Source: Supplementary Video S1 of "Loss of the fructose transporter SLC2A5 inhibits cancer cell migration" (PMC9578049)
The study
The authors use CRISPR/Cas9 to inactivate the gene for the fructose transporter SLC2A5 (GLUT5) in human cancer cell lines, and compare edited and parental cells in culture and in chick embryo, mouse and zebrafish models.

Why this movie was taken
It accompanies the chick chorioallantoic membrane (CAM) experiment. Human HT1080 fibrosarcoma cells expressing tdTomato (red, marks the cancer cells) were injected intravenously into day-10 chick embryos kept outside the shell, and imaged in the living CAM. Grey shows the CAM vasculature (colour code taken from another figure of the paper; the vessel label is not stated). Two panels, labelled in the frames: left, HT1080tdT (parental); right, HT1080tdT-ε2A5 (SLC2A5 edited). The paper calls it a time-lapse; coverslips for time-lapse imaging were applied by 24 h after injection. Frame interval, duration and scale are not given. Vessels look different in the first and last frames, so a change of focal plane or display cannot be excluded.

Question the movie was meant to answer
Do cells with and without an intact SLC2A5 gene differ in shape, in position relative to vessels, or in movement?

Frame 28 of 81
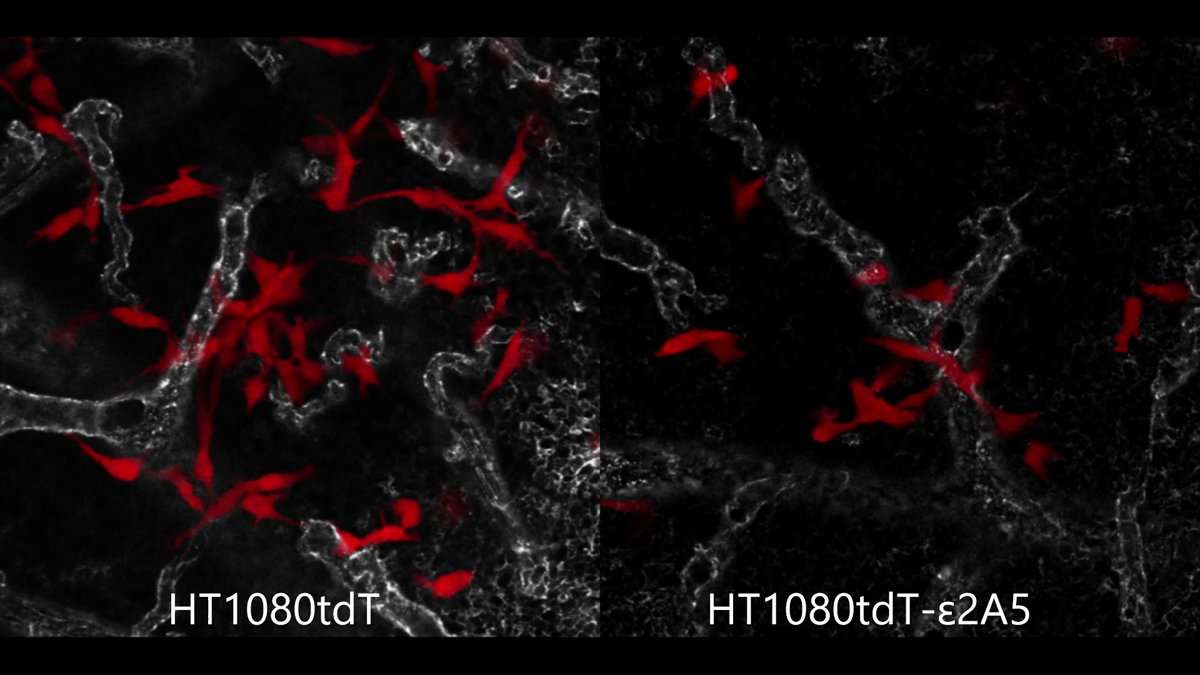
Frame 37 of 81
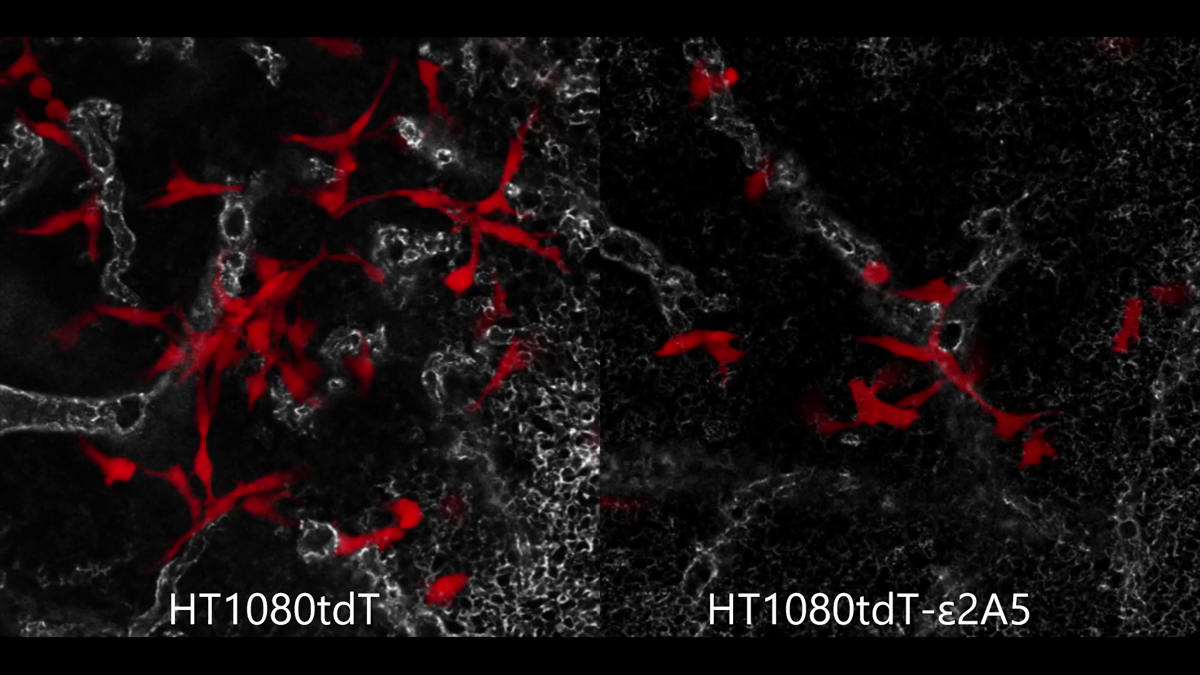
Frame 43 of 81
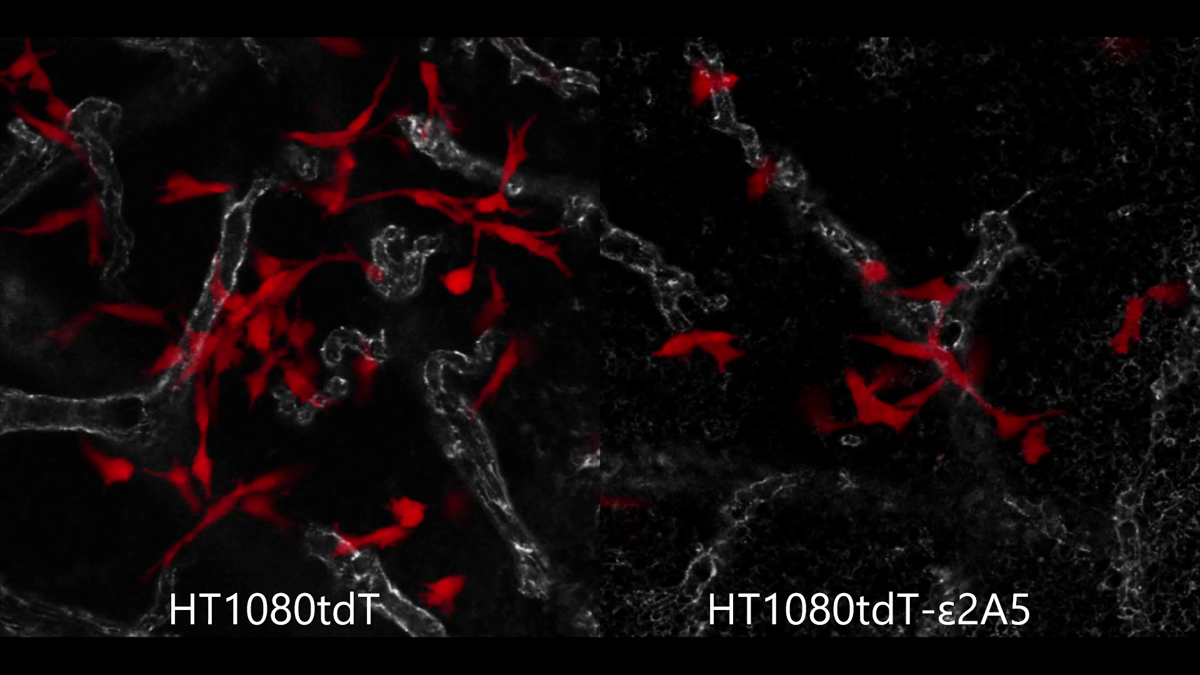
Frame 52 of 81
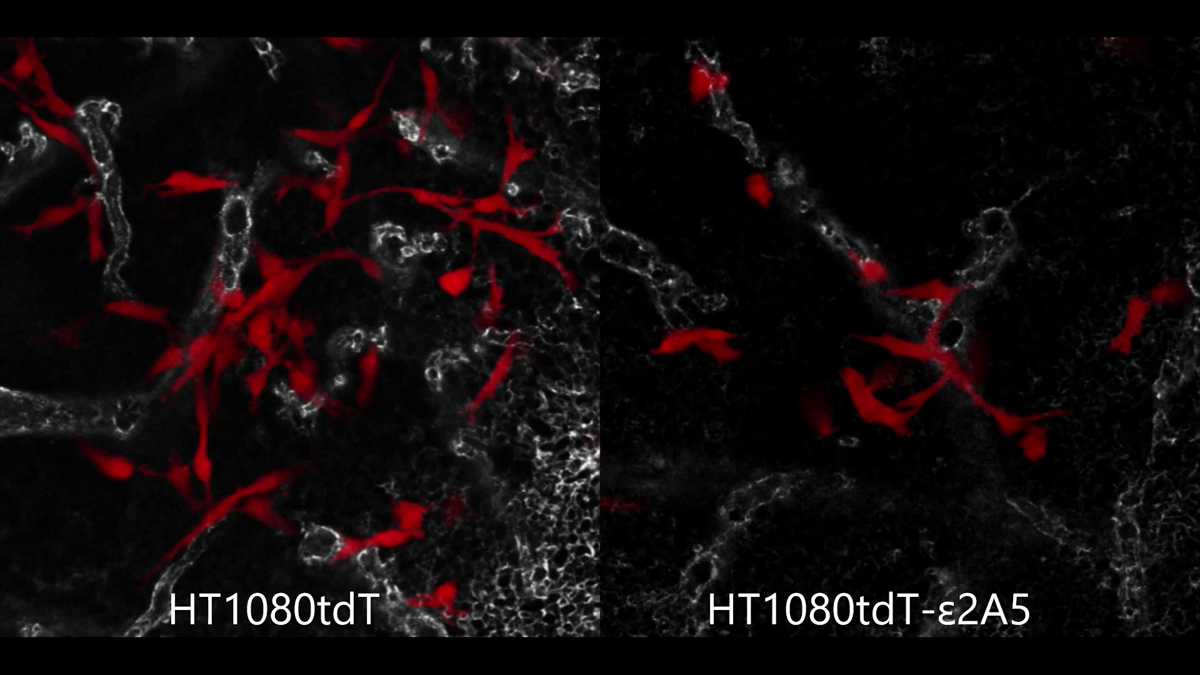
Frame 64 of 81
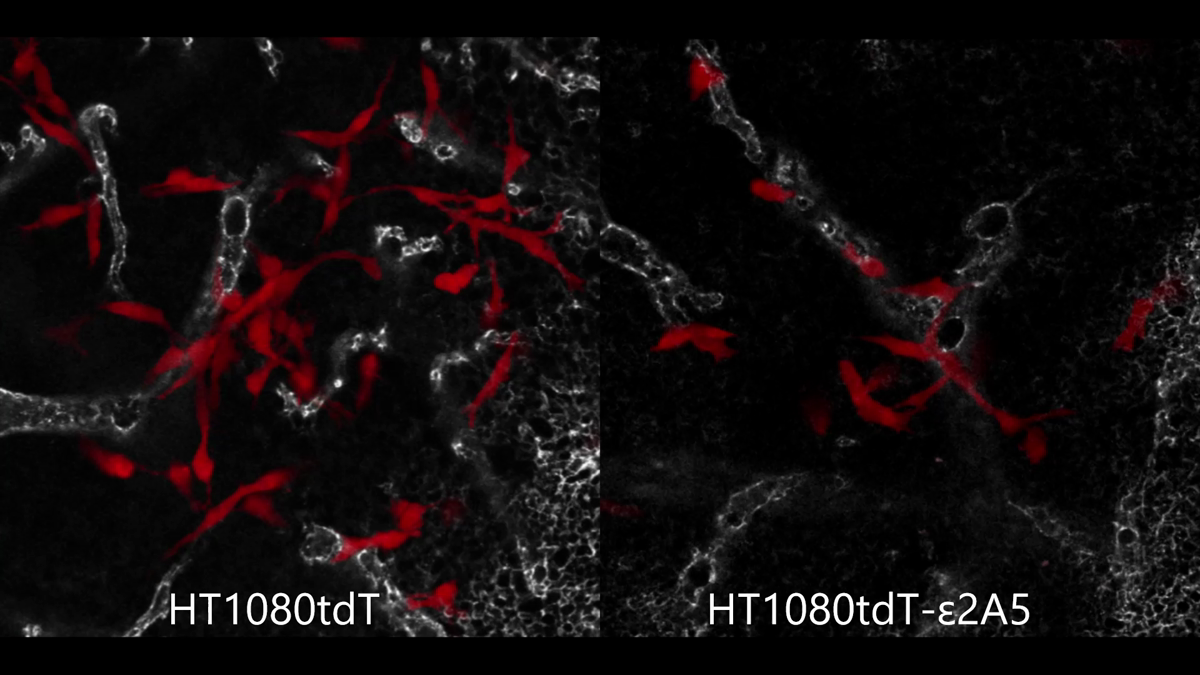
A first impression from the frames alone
A small vessel beside tumour cells seems to lose its lumen: double wall, then small ring, then solid bright point. Seen: the looping vessel starts as a tube with two walls (frames 1 and 16). A small ring or bright spot marks its bend in frames 28-52, and from about 56 that point is solid and bright while the vessel becomes a thin bright line. The deep slice at 43 still shows two walls, but the deeper-looking slice at 74 shows a thin line, so focus alone explains this poorly. Known: unperfused capillaries narrow and collapse, and regressing vessels lose lumen before they disconnect. Inference: the vessel is collapsing or constricting, with wall label crowding as the walls meet. Compression by neighbouring tumour cells is less likely if distant vessels thin too.

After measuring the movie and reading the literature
Two small vessels narrow during tumour imaging
Partway through this chick-membrane movie, two of two reliably measured small vessels in the unedited tumour field narrow to about half their width while two of two large vessels stay open; a change of viewing depth is not fully excluded, and the cause is untested.

Two of two reliably measured small vessels in the parental HT1080 field narrow to about half, and two of two large vessels do not. What is missing comes first: there is no z-stack and no flow marker, and the deep-vein signal I first used to match depth had already fallen to background by t17. Focus is therefore less likely, not excluded.

The movie holds 27 real time points, each shown three times. At the bend of the S-shaped vessel the width stays near 18 px to t17 (frame 51), then falls to 9 px by frame 64 while the lumen fills with signal. The fall holds at three thresholds. The reader's earlier shrinkage, frames 28-51, is not seen in the width. A second small vessel about 230 px away narrows to 0.49-0.61 at six of seven positions from the same step, straightens, and keeps two walls at its lower end.

The reader argued that frame 74 is a deep view and so rules out focus. It is not; the deep trunk is haze there. A better test is pattern similarity. Late views resemble those at t16-17 about as closely as t10-14 do, in the plexus and in both large vessels, although the bend was wide throughout t10-14. The large depth jump at t15 leaves the bend wide. Against my reading, summed label rises by 1.44 at the bend, which a cut through the vessel top could also give.

Shared onset and sparing of the tapering vessel beside the densest cluster argue against squeezing by neighbouring tumour cells. In the SLC2A5-edited field one small vessel steps down later and by about 20%, and another is mixed, so no genotype claim is made.

I infer that these small vessels lost distending pressure or constricted (about 55%); focus keeps about 30%. Coverslip, oxygen, temperature, light and falling heart output are untested causes. A tumour cell appears to divide at t18-19, but tumour motion falls in both fields, so declining health is possible.

The passages read, Figures 6 and 10 and the legends of DataSheets 2-7 do not report vessel narrowing; DataSheet1 was only word-searched. Nearest opened paper is zebrafish pruning with early lumen collapse; regression of poorly perfused CAM segments is also known. Left as new is only the shared timing beside a colony in one field. That vessel-contact scores could shift when vessels shrink is an unmeasured inference.

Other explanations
1. Focal-plane change or cut through vessel tops, about 30%. For: the view became shallower up to t16; deep-vein marker cannot see later shifts; a cap cut is also thin and bright, and the rise in summed label at the bend fits it. Against: plexus, tapering and horizontal vessel patterns at t22-27 resemble t16-17 as much as t10-14 do; straightening; two walls still seen in the second vessel. Local tilt is open. Test needed: z-stack; cannot be run.
2. True regression, about 8%. For: lumen collapse can start pruning. Against: two vessels start together; no disconnection seen.
3. Squeezing or signalling by adjacent tumour cells, about 5%. For: cells touch both vessels. Against: shared onset; the tapering vessel beside the densest cluster keeps 0.90-0.99.
4. Display scaling or bleaching, under 2%: widths hold at three thresholds and large vessels are unchanged.

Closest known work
Nearest opened: PMC4401649, zebrafish pruning type I, where lumen collapse precedes endothelial rearrangement. Same: lumen loss with wall still present. Differs: single branches that later disconnect; here two vessels start together and stay connected as far as seen.
PMC8669669 (opened): 33 h CAM imaging; poorly perfused segments regress, and it states that CAM vessels constrict in hypoxia. Same tissue; slow mesh remodelling, no tumour cells, no sudden narrowing in the passages read.
PMC9265041 (opened): MRI gas challenge of CAM tumour grafts; no single-vessel lumens.
PMC3795766 and PMC6551637: openings only.
Left as new: shared-onset narrowing of two small CAM vessels beside a metastatic colony, with large vessels spared; one field, cause untested.

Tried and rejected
Deep-vein index as depth marker: dropped, at background by t17. Trunk high-pass index: dropped, plexus overlaps it. Single plexus-intensity match (t10 against t27): not used alone, since deep signal differs between those points. Lateral drift: grey shift 0 px except one pair. Repeated frames: one per triplet used. Bottom-vessel mouth: earlier width unreliable (SD 6-10 px); it read wider, not narrower, late (ratios 2.37 and 1.43). Trunk hairpin, top arch and edited top vessel: noisy or mixed. A check returned nothing; rerun as checks.

